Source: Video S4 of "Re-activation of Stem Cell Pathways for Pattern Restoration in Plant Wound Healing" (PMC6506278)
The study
The authors use a UV laser to kill chosen single cells or small groups of cells in the root meristem of living Arabidopsis thaliana seedlings, film the growing root, and examine how the surrounding cells divide and which cell identities they take. Cell walls prevent plant cells from migrating. From outside to inside, the layers are lateral root cap, epidermis, cortex, endodermis and pericycle.

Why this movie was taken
It follows a cell-cycle gene, CYCD6;1, known from earlier work to act with the transcription factors SHR and SCR in the stem cell divisions that form cortex and endodermis. Cortex cells were ablated. Green is a CYCD6;1 GFP reporter (probably the promoter line CYCD6;1::GFP; the exact line is not stated for the movie). White is propidium iodide, which outlines cell walls and enters dead cells; ablated cells look saturated at first. Confocal time-lapse of one root, apparently on the tracking vertical-stage microscope; printed clock 1.0 to 17.8 h, about 12 min per frame. No scale bar.

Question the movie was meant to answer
Does the CYCD6;1 reporter signal change after cortex cells are killed, and if so where, and when relative to any cell divisions?

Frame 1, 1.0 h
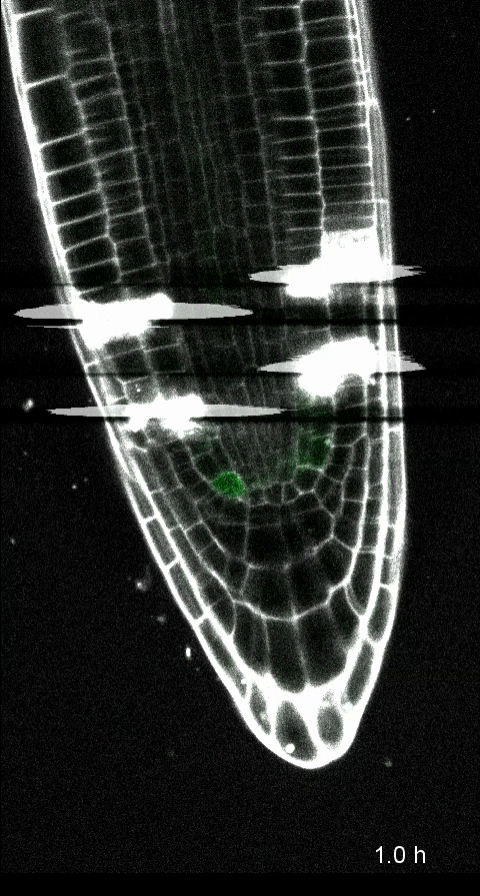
This Arabidopsis root meristem builds its layers from stem cells set around the quiescent centre, just above the columella. Each cortex/endodermis initial divides, and its daughter then splits lengthwise into an inner endodermal and an outer cortical cell. From earlier work, SHR moves outward from the stele, joins SCR and switches on CYCD6;1, a D-type cyclin that promotes this layer-forming division. Higher up, cells mostly divide crosswise and lengthen their own file. Because walls fix cells in place, a dead cortex cell can be replaced only if a neighbour divides toward the gap and its daughter takes on cortical fate. The experiment asks whether such neighbours call on CYCD6;1 outside its usual niche.

At 1.0 h the root carries four wounds, two on each flank, where dead cells have lost membrane integrity and flooded with propidium iodide; saturation streaks hide how many cells died and their immediate neighbours. Elsewhere, including the root cap, living cells still exclude the dye. The reporter is strongest in one cell beside the quiescent centre, at the position of an initial or its daughter, and weaker in a few cells on the opposite flank, reaching up toward the lower wound. This is probably mostly normal niche expression. No clear signal surrounds the upper wounds, and no wound-induced division can be identified yet.

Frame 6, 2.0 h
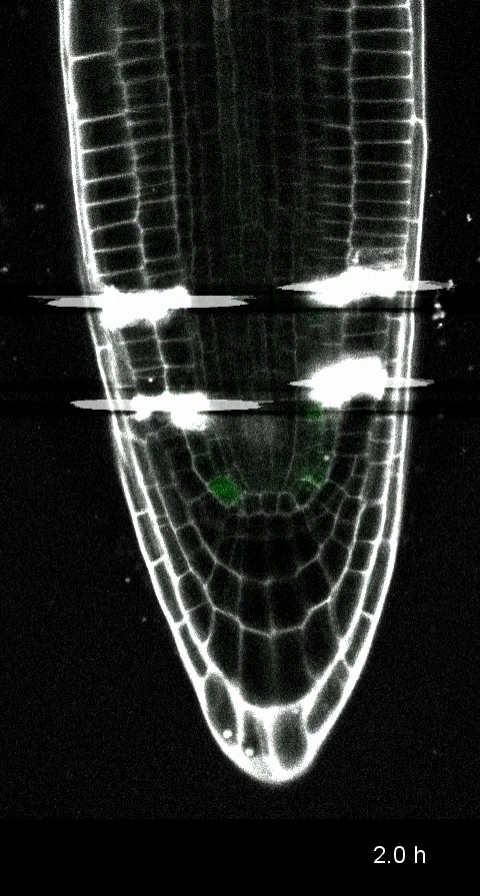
The damaged cells are losing dye and only beginning to collapse, while their living neighbours have yet to divide visibly. In the upper wound on the flank with the weaker reporter, the dye-filled mass loses its uppermost part, but that outer cell keeps its walls in place and only drains of stain, leaving speckled contents above a solidly stained band. Most of this change is therefore dye loss, perhaps from a cell that was leaky rather than fully destroyed, and not squeezing. The other three stained masses shrink by only about 12–22%, partly as glare fades. Lost turgor in dead cells and pressure from turgid neighbours could contribute, and the pressure change may itself be a cue, though this movie cannot test that.

CYCD6;1 reporter stays strongest in the same cell beside the quiescent centre. On the opposite flank it remains weak but reaches the inner edge of the lower wound; a trace beneath the upper wound is too close to background to call induction. An hour is short for transcription and GFP maturation to give a strong new signal. No new wall is identifiable beside the wounds.

The tip also swings toward vertical, probably a gravitropic correction, suggesting that the wounded root still grows.

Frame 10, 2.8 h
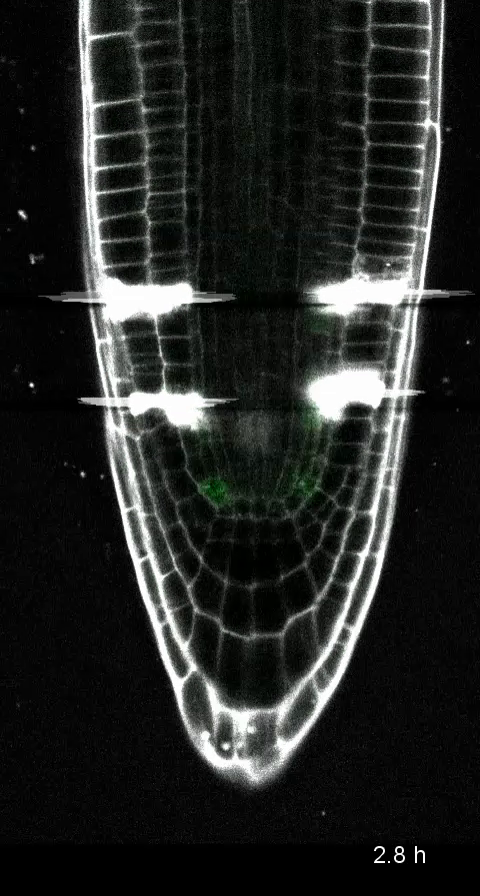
The stem cell niche is still the main site of CYCD6;1 promoter activity, but it is becoming more even between flanks because one side fades. The cell beside the quiescent centre that dominated earlier has dimmed by roughly a fifth and looks mottled, while its counterpart opposite holds steady, with weak expression continuing up that file to the lower wound. A faint trace also extends toward the lower wound on the first flank. Initials probably switch the gene on and off with their own division cycles, though a small focal shift as the root turns could dim one side.

The trace beneath the upper wound persists in the same place at the inner edge of the dead cells and roughly doubles, so it now stands out from background. It is the earliest hint that a living cell outside the niche is responding, but it is still too weak to call induction. No new wall is identifiable beside any wound.

At the tip, the outermost columella cells show a more irregular outline, perhaps early normal shedding.

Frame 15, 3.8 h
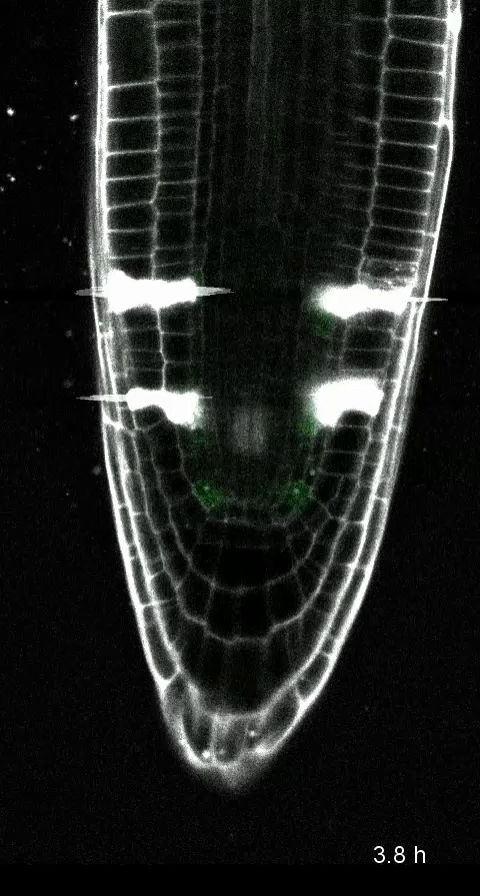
CYCD6;1 promoter activity is now linked to the wounds as well as the niche. The cells flanking the quiescent centre carry similar, modest signal on both sides, because the formerly brighter one keeps fading. Weak reporter along the inner edge of both lower wounds strengthens, although the files here already had some expression. The trace beneath one upper wound nearly doubles again without moving, and a first, fainter spot appears at the inner end of the upper wound on the other flank. Signal rising at both upper wounds, well away from the initials, fits early induction in living inner neighbours, probably endodermis, but it remains faint and dye glare obscures the cells' borders.

The stained masses shrink by only about 3–11% over this hour, so collapse is slow and partly hidden by glare. No new wall can be identified beside the dead cells; any reporter response would therefore precede visible division.

In the lateral root cap, away from the wounds, a faint cross wall becomes more distinct. It may be a young wall maturing after ordinary division, though refocusing could also reveal it.

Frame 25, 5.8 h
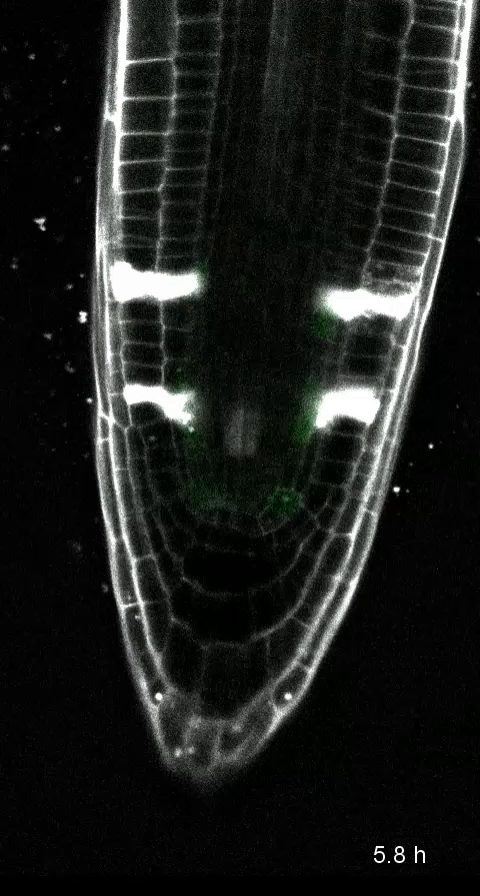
CYCD6;1 promoter activity is shifting from the initials toward living cells inside the wounds. The clearest signal now follows the inner edge of the lower wound on the flank with the weaker initial expression. Just below the upper wound on that flank, the former trace has become a small, persistent patch. This well-separated site now makes local induction likely, probably in endodermis, although dye glare still hides the responding cell's borders. The opposite flank responds more weakly, with faint signal beside its lower wound and only a hint at the upper one. Beside the quiescent centre, the formerly dominant cell has lost about half its signal since 3.8 h, while its counterpart remains mottled.

As glare fades, each dead mass proves to span two layers, apparently epidermis and cortex, leaving the endodermis as the nearest living cell on the inner side. The dead cells look thinner, though fading glare exaggerates this. No new wall is identifiable beside them, so promoter activation appears to precede visible division, as expected if CYCD6;1 helps drive it.

In the outermost root cap, cells contain bright, shifting dye-positive bodies, possibly internalised dye in ageing cells nearing normal shedding.

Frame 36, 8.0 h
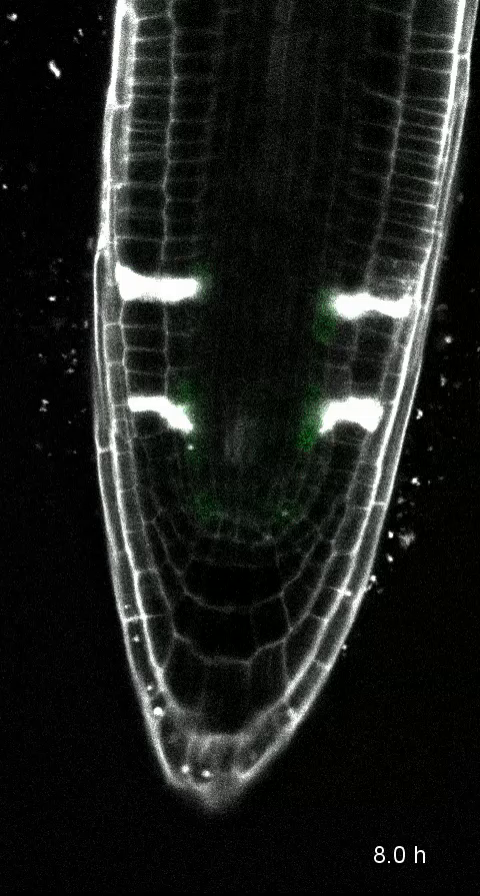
Living cells just inside the killed cortex are strengthening CYCD6;1 promoter activity, while the stem cell niche contributes less. The small patch beneath one upper wound now fills roughly a cell-sized area along the inner edge of the dead cells. On the same flank, expression beside the lower wound extends above and below the dead cells' inner ends. The opposite flank is following more weakly, with a clearer signal at its lower wound and only a faint one at its upper wound. Growth at separate sites over two hours, while the niche signal fades to small specks, argues against a general focus or brightness change and supports local induction, probably in endodermis. SHR and SCR, normally active there, could make these cells competent to respond, but this movie does not show them.

The dead cells flatten slightly further, consistent with continued squeezing by turgid neighbours. No new wall is identifiable in the responding cells, so the reporter still leads visible division, although dim inner walls could hide an early one.

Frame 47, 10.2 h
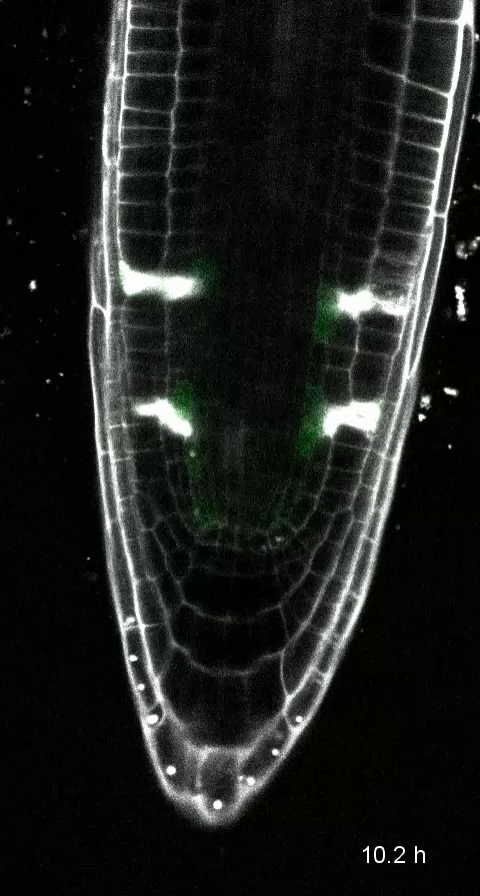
The living cells just inside the killed cortex have raised CYCD6;1 promoter activity further, and the response stays local. On the stronger flank, reporter fills an elongated cell-sized patch beside and below the upper wound and a longer strip spanning the lower one. The opposite flank is catching up, with a distinct patch above the inner end of its lower wound that now matches the other flank in peak brightness, but only weak signal at its upper wound. GFP builds gradually, as expected from sustained transcription of a fairly stable protein. The responding cells probably belong to the endodermis.

The niche stays low: the initial on one side holds a faint signal joined by a trail to the lower wound, while the other side keeps fading. The wound response therefore grows without any matching rise in the stem cells.

The dead cells thin further, most clearly in two wounds. Living tissue between the upper and lower wounds lengthens by about 5% over these two hours, so growth continues. No new wall is resolvable in the responding cells, so visible division still lags promoter activation.

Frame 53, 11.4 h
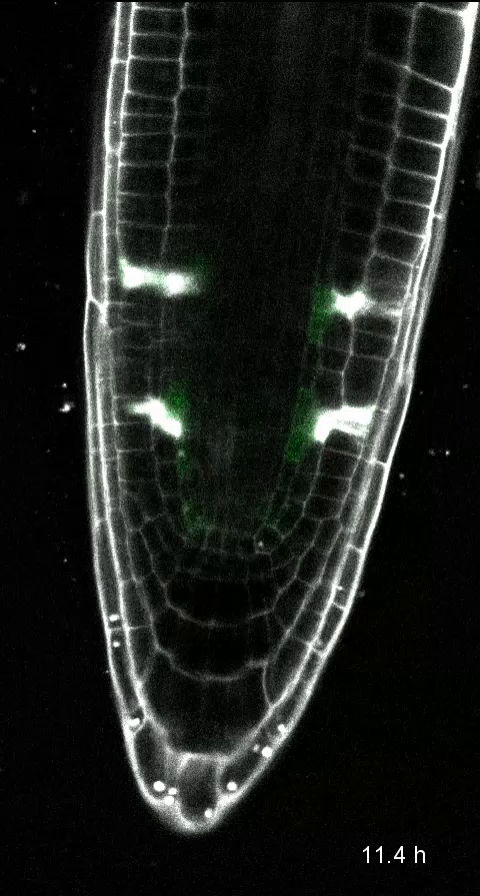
The endodermal-position cells inside the wounds keep raising CYCD6;1 promoter activity rather than recruiting many new neighbours. All four sites gain roughly a fifth over this interval. On the stronger flank, the upper patch and lower strip keep nearly the same extent, while on the other flank the patch just above the inner end of the lower corpse becomes the brightest single site in the root and already has a rounded outline. The upper wound of that flank still has only a weak halo at its inner end. Faint signal persists on both sides of the niche, so wound induction adds to normal stem cell expression instead of replacing it.

The corpses continue to give way. In the stronger flank's upper wound, the outer part fades to a thin remnant beside a compact inner mass whose pointed corners suggest compression between turgid neighbours; dye loss could contribute. No new lengthwise wall is resolvable in the reporter-positive cells, so visible division still lags, though inner walls stain poorly.

In the outermost root cap, dye-positive bodies change position between frames 12 min apart, so they are mobile inside the cells, probably in vacuoles or streaming cytoplasm.

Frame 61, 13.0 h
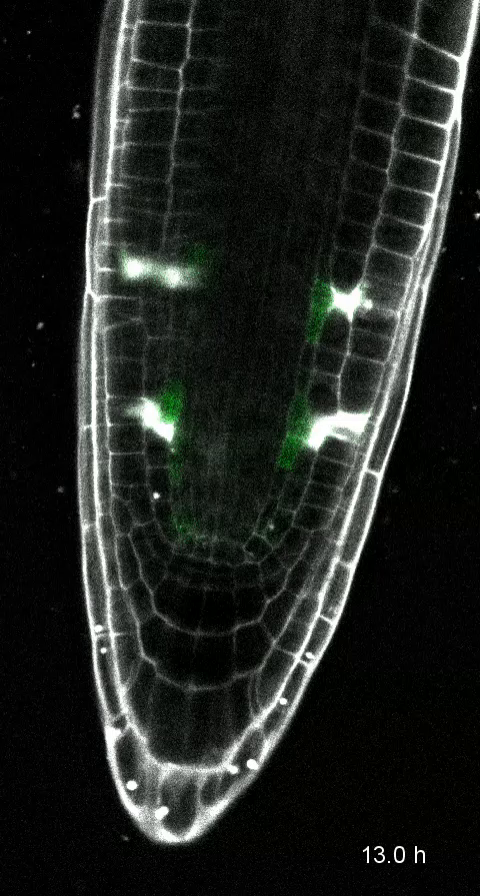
The responding cells inside the wounds raise CYCD6;1 promoter activity faster, mostly within the sites already switched on. On the stronger flank, the upper patch and lower strip brighten and gain straight, wall-like borders, and by 13.0 h a thin crosswise wall is visible between two reporter-positive cells beside the lower corpse. Those two stretches already differed in brightness hours before, so this is probably an older end wall coming into view, not a new division. The opposite flank's lower wound strengthens most, nearly doubling beside and just above the inner end of the dead cells. Its upper wound has a diffuse halo approaching one cell in size, and niche expression stays faint. Signal in the stele interior does not rise, which argues against a simple gain in brightness. A cue acting over about one cell's distance would explain this restriction; contact with the corpse or a pressure change are possible cues.

The stronger flank's upper corpse is now a compact star with concave sides, as expected if turgid neighbours bulge into it from several directions. No new lengthwise wall can be resolved in the reporter-positive cells, so restorative division remains unconfirmed more than nine hours after the first wound-associated signal.

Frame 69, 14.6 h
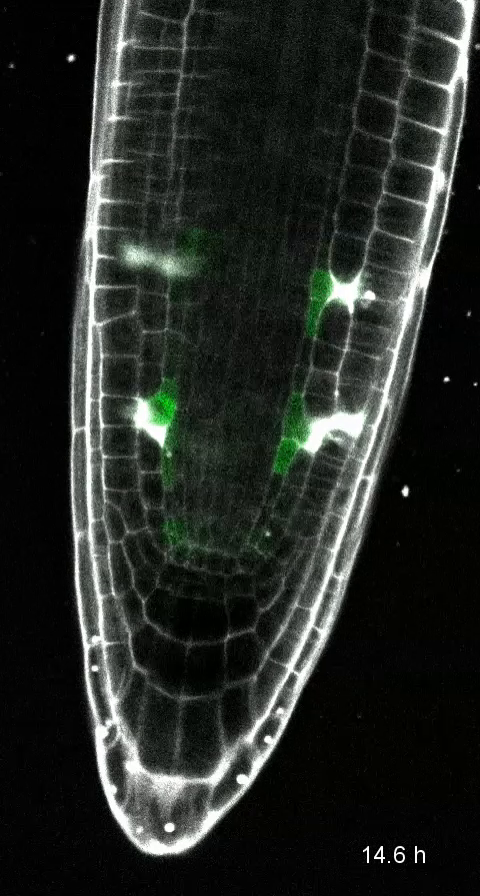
The cells inside the lower wounds are moving from switching on the CYCD6;1 promoter toward filling the gap. On the more slowly responding flank, the brightest reporting cell shows a rounded shoulder pressing into the collapsed corpse; its outline sharpens and its signal climbs by more than half, although its area has hardly changed since 11.4 h. On the opposite flank, the reporter-positive cell beside the lower corpse also bulges outward, beyond the line of its own file. Such cells probably bulge because the dead neighbour no longer pushes back. This widening would give room for a lengthwise division whose outer daughter lies in the cortical position. Rounding for mitosis is also possible, but no chromosome marker is present and no new lengthwise wall is resolvable.

The crosswise wall between the two reporter-positive cells on that opposite flank persists and grows clearer, which fits an older end wall sharpening in focus. All four wound sites and one side of the niche brighten by roughly half; since stain in the deeper tissue also becomes clearer, better optical access may contribute. The first flank's upper wound remains weak.

At the tip, dye collects in a wedge beneath the columella's outermost layer, probably where cells are separating before normal shedding.

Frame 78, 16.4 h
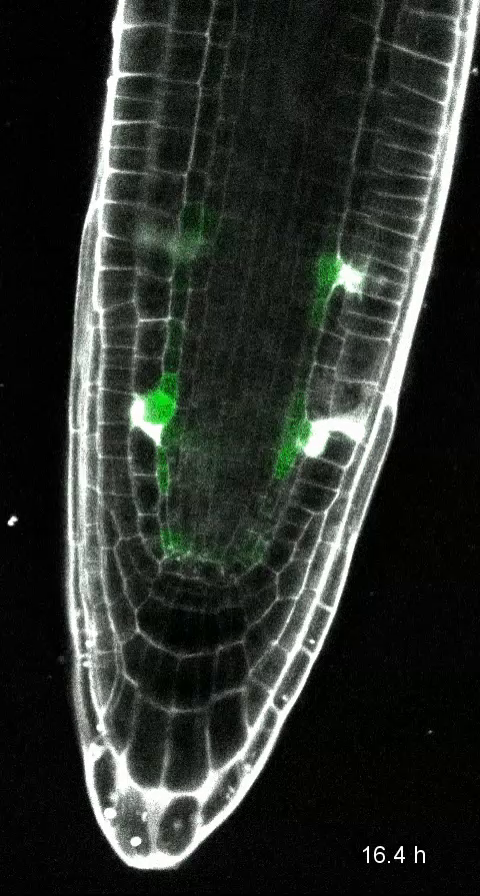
A reporter-positive cell appears to be partitioned lengthwise beside a corpse, the first sign of a restorative division. On the flank that responded first, the cell bulging into the lower corpse has no internal wall until about 15.4 h; by 16.0 h a wall separates a small outer compartment, still reporter-positive, from the file. The wall continues the line of the endodermis–cortex wall above, so the compartment lies in the cortical position. It forms where the bulge already was, which favours a real division, although the plane shifts here and could have exposed an older wall. The crosswise wall below it remains traceable.

On the slower flank, the rounded cell remains the brightest CYCD6;1 reporter site and enlarges over the corpse. From about 15.4 h, a curved wall separates it from a smaller, dimmer wedge-shaped cell above. It could be the outer product of an oblique division or a separate swollen endodermal cell. Rounding over hours makes a single mitosis unlikely.

Faint promoter activity also runs up this flank's endodermal file to the cell-sized patch at its upper wound. The response may be spreading, but sharper focus on this file contributes.

At the tip, two outermost columella cells round away from a dye-filled wedge, supporting separation before shedding.

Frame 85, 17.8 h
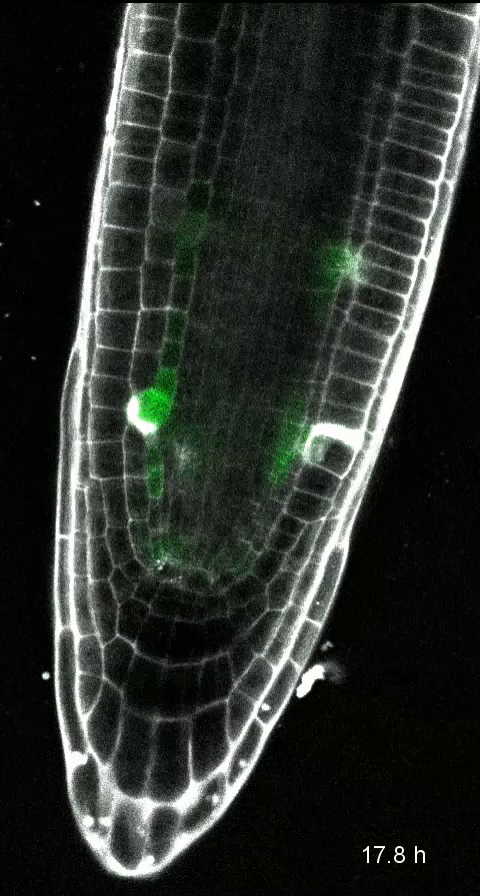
The living inner neighbours are sustaining CYCD6;1 promoter activity, with little new recruitment. On the flank that responded first, the small outer compartment at the lower wound keeps its reporter and its bounding wall to the end, which strengthens the reading of a lengthwise division. On the slower flank, the rounded cell remains the brightest, widens by about a fifth in area and stays lodged in the cup-shaped corpse, reaching into the cortical position. A curved boundary separates it from the wedge-shaped reporter-positive cell above and on its inner side. That fits an outer daughter beside an inner sister, but a swollen endodermal cell under an older neighbour would look alike. Above them, weaker reporter resolves into a chain of cells reaching the upper wound, though sharper focus here contributes.

Opposite, the upper site blurs and its corpse dims as the plane shifts, so this is not evidence of switching off. The lower corpse now arches over an intact cell, probably epidermal, which probably helps squeeze it.

Overall, the movie supports local induction inside killed cortex, starting about 12 hours before the first lengthwise wall could be seen in a responding cell. It does not establish that an outer daughter became cortex.

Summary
The Arabidopsis root meristem makes cortex and endodermis from initials beside the quiescent centre. From earlier work, SHR and SCR switch on CYCD6;1 there to promote the lengthwise division that separates the two layers (PMC7768756). Because walls prevent migration, killed cortex can be replaced only by a neighbour's division. At 1.0 h the reporter was mainly in the niche. By 3.8 h, weak signal lay at the inner ends of all four wounds, which span cortex and apparently epidermis. From 5.8 to 10.2 h it strengthened into cell-sized patches in living cells just inside the corpses, probably endodermis. Niche signal fell early and partly recovered on one side after 13 h. The corpses thinned, through dye loss and probably squeezing by turgid neighbours. By about 13.6 h reporting cells bulged into both lower corpses. Around 15.6–16.0 h a lengthwise wall became visible in one of them, cutting off a small reporter-positive compartment in the cortical position that persisted to 17.8 h. On the other flank, a rounded bright cell enlarged into the corpse. Tissue between the wounds lengthened, so the root kept growing.

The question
The movie answers clearly on where: CYCD6;1 reporter rises in inner neighbours of killed cortex, at sites well separated from the niche. Compare 1.0 h with 10.2 and 13.0 h. Onset is approximate: faint signal at 2.0–3.8 h, convincing at 5.8–8.0 h, with GFP maturation adding delay to true promoter activation. On order, the reporter leads by about 12 h: the first lengthwise wall in a responding cell is seen at about 15.6–16.0 h. This rests on one site, and dim inner walls, glare and a focal shift from about 15 h could make the wall appear late. The rounded cell on the other flank could be an outer daughter or a swollen endodermal cell. In other ablations from the same field, cells beside the wound divided within 5–12 h (PMC6900583), so an earlier division may have been missed. There is no unwounded control, and neither the gene's necessity nor cortical fate was tested.

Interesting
1. The rise is one-sided: inner neighbours respond, whereas cortical cells above and below the corpses and outer neighbours show no clear signal. SHR and SCR may confer competence on the inner layer. The pattern is fairly certain, the cause is not. Ablate cortex in *shr* and *scr* mutants carrying the reporter.

2. Reporter-positive cells bulge into both lower corpses before a lengthwise wall is seen in one of them. Lost mechanical support might promote swelling and set the division plane. Signal later extends along the slower flank's file, which might mean a travelling signal. Confidence is moderate for bulging before division and low for the spread, since focus shifted. Use membrane and microtubule markers in three dimensions, and alter turgor osmotically.

3. A diffuse dye-positive patch lies in the central stele level with the lower wounds from about 2 to 12 h, then fades. A separate spot appears from about 17 h just inside the slower flank's lower wound. Either could be unintended inner damage, which might add to the response, or an out-of-focus wound. Confidence is low. Collect full stacks immediately after ablation, and compare stele-only ablations.

